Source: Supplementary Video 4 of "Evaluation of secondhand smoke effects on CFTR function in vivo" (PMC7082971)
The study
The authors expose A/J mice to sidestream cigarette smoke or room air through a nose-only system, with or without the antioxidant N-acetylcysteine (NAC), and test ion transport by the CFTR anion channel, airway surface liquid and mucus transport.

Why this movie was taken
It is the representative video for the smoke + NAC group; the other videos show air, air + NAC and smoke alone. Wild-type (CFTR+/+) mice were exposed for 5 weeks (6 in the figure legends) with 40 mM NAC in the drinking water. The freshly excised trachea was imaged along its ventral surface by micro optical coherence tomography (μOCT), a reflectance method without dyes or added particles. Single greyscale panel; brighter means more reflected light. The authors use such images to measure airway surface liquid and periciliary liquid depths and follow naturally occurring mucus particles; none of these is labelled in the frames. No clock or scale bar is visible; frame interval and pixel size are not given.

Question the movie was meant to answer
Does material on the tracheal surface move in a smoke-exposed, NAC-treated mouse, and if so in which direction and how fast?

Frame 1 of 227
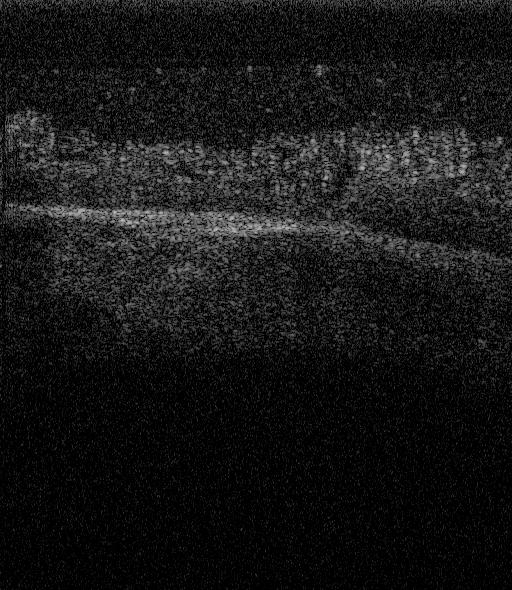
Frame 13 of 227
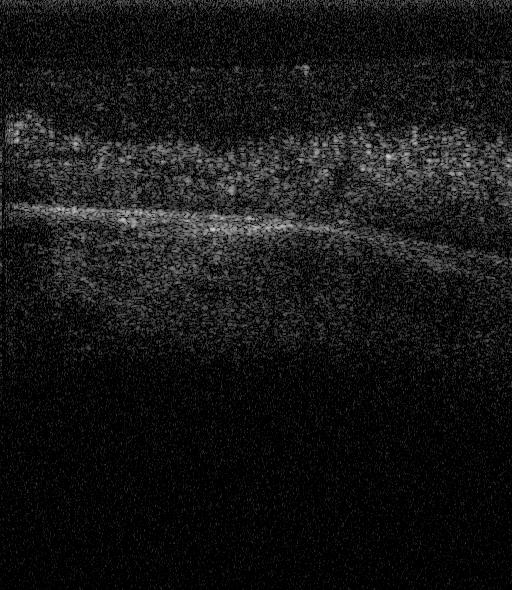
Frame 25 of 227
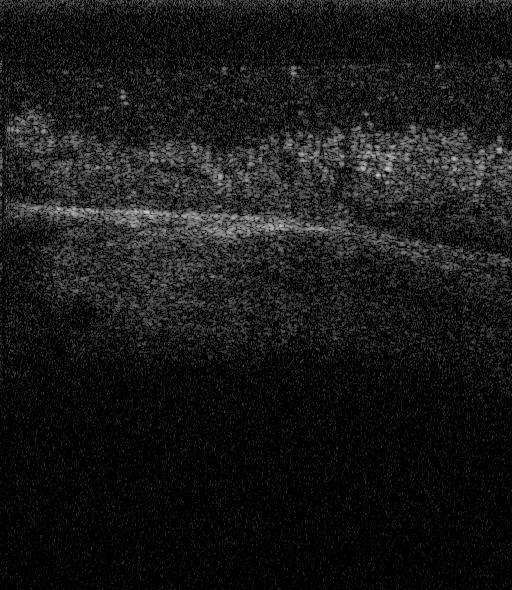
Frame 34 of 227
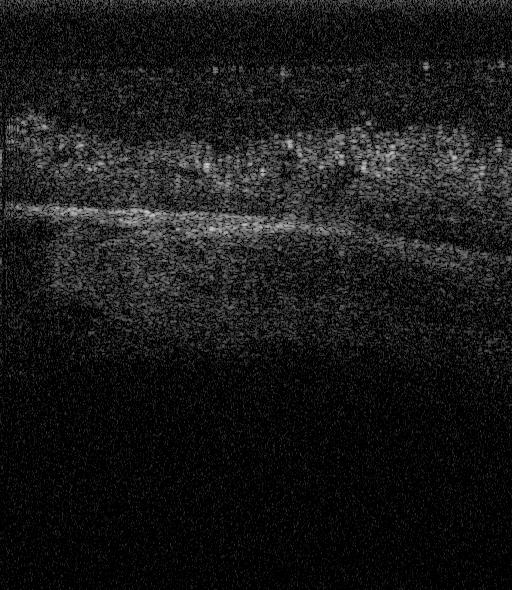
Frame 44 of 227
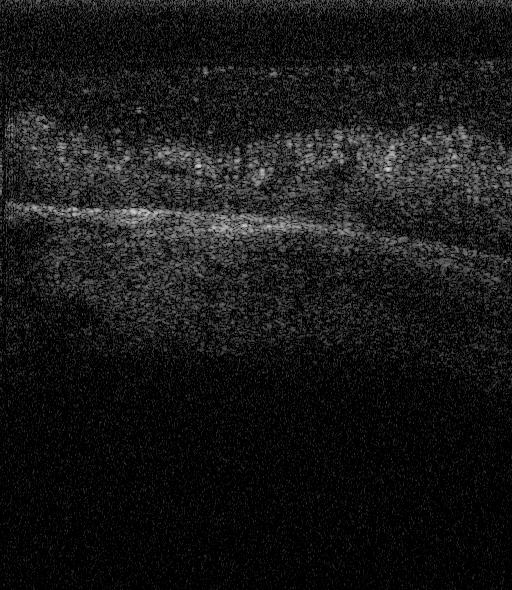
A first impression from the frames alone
The fluid moves in near-linear shear, fastest at its upper boundary, so 'transport rate' depends on the depth of the particle tracked. Seen: flecks near the boundary travel steadily toward the mound, mid-depth flecks cover about half that distance, and scatterers at the band barely move (for example the lasting scatterer above the cleft against the upper flecks, 169-211). Established: cilia working on clear fluid should drive best the layer next to their tips, whereas a stress or moving film at a free surface gives a profile like this one. Inference: the most visible motion is probably not local mucociliary transport. It could come from a surface film pulled from elsewhere, a surface-tension gradient or evaporation. Tracking the easiest flecks would report good transport over almost static material, which bears directly on any claim of NAC rescue.

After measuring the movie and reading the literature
Tracheal fluid moves fastest at top, not wall
In this one film of a smoke-exposed, NAC-treated mouse trachea the liquid slides steadily over an almost motionless layer, fastest at its upper surface and slower with depth, so a "mucus transport rate" read from it depends on the height of the fleck tracked; what pulls the liquid was not tested.

Not tested: no cilia arrest, humidity control or cross-plane scan exists in this file, so the driver is inferred, from one movie of one mouse.

The first reader's main observation holds. The movie is a longitudinal section through an excised mouse trachea with liquid over a granular band. Flecks at the upper boundary move left at 1.22 px/frame, those at half depth at about 0.6, and fluid just above the band at 0.2 or less; the band itself is still. Tissue and surface level hold to about 1 px. In four windows and three time blocks the half-depth speed was 0.26-0.51 of the surface speed, 12 of 12 below the 0.75 of a stress-free film, though the three leftmost counts rest on few confident depths. The profile is near-linear only over about x 280-500 and bends toward the mound, so 'along the whole section' is too wide.

What drives it? Bead tracking over beating nasal cilia shows speed falling with height, and the left half of the paper's air control is likewise fastest just above the epithelium. Here the order is reversed. I infer traction from the upper surface, or a film drawn from elsewhere, over a no-slip layer. Draught, surface tension and distant cilia cannot be separated.

Several measurements weaken this. In-plane flux drops by about a third toward the mound under a level surface, so flow is three-dimensional and distant cilia are a real rival. Band speckle changes over tens of frames, so motion across the plane is possible. Wall flicker at 0.25-0.35 cycles/frame was found in only 1 of 4 movies, so its absence here says little. One buried spot oscillates sharply at 0.36 cycles/frame, possibly a live cilium under the band.

The pattern appears in 1 of 4 movies: air+NAC peaks mid-depth and smoke alone swirls. With one movie per group, nothing follows about smoke or NAC.

The paper derives transport from native particles or streak angles without stating depth and plots no depth profile. With assumed typical settings, surface flecks would score about 48 um/s and mid-depth flecks about 24, near the paper's SHS+NAC and SHS means. That match may be chance. It illustrates the size of the depth effect; it does not show the rescue is wrong. Observation confirmed; 'not local transport along this section' probable; surface cause unproven.

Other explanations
1. Distant or off-plane cilia pump the liquid across this patch (0.3). For: in-plane flux is lost. Against: a purely pressure- or gravity-driven film under a stress-free surface gives a half-depth ratio of 0.75; observed 0.26-0.51 in 12 of 12. Lateral viscous coupling or a film pulled by distant cilia was not modelled and could fit; that hybrid overlaps the best explanation. 
2. Local ciliary drive along the section at the band (0.03). Against: near-band speed 0.2 px/frame or less, rising away from the wall, opposite to PMC5510807. 
3. Local cilia driving across the section (0.1). For: band speckle loss, one beating spot. Not testable in a single plane. 
4. Stage drift or display artefact (below 0.01): tissue fixed to 1 px. 
5. Bias from mean subtraction or bright flecks (below 0.03): raw, clipped and split analyses agree except for the slowest near-band bins. 
6. A mucus gel carried whole (below 0.05): shear fills the depth rather than a plug.

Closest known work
Nearest: PMC5510807 (opened): bead speed above beating human nasal cilia falls parabolically with distance from the ciliated edge. Same quantity, opposite profile, different preparation (cells in water). What is left as new: a label-free uOCT record offered as mucociliary transport in which speed rises away from the wall to a moving upper surface. Others opened (passages read, not whole papers): PMC13178651, mucus moved by imposed airflow without cilia; no depth profile seen. PMC3553101, uOCT method, 32-40 frames/s, 0.5 mm fields, one MCT velocity per sample. PMC11444503, uOCT MCT from average particle slope in the ASL region, depth not resolved. PMC7093113, mouse trachea in vivo, manual particle tracking. PMC5678121, OCT tracer velocimetry in mouse trachea, flow lost with cilia. PMC12779159, simulated ciliary swirls; in its local cluster model upper particles can move more than lower ones within about 10 um of cilia, so 'faster higher up' alone is not foreign to ciliary flow close to the tips.

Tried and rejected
2D window correlation on the main movie gave few confident vectors, so 1D depth-following kymographs were used. The 0.48 cycles/frame peak in air+NAC fills all tissue and is treated as an instrument alternation. Rightward motion at the mound foot (+0.1, y 113-125) overlaps the static mound and varied between blocks; no return cell claimed. Surface level gave no sign of evaporation beyond 1 px. Streak fade with lag was similar at all depths, so it does not locate the out-of-plane flow. Smoke-movie wall speeds are unreliable, and its oscillating pixels lie mostly in one column near x 210, not read as beating.

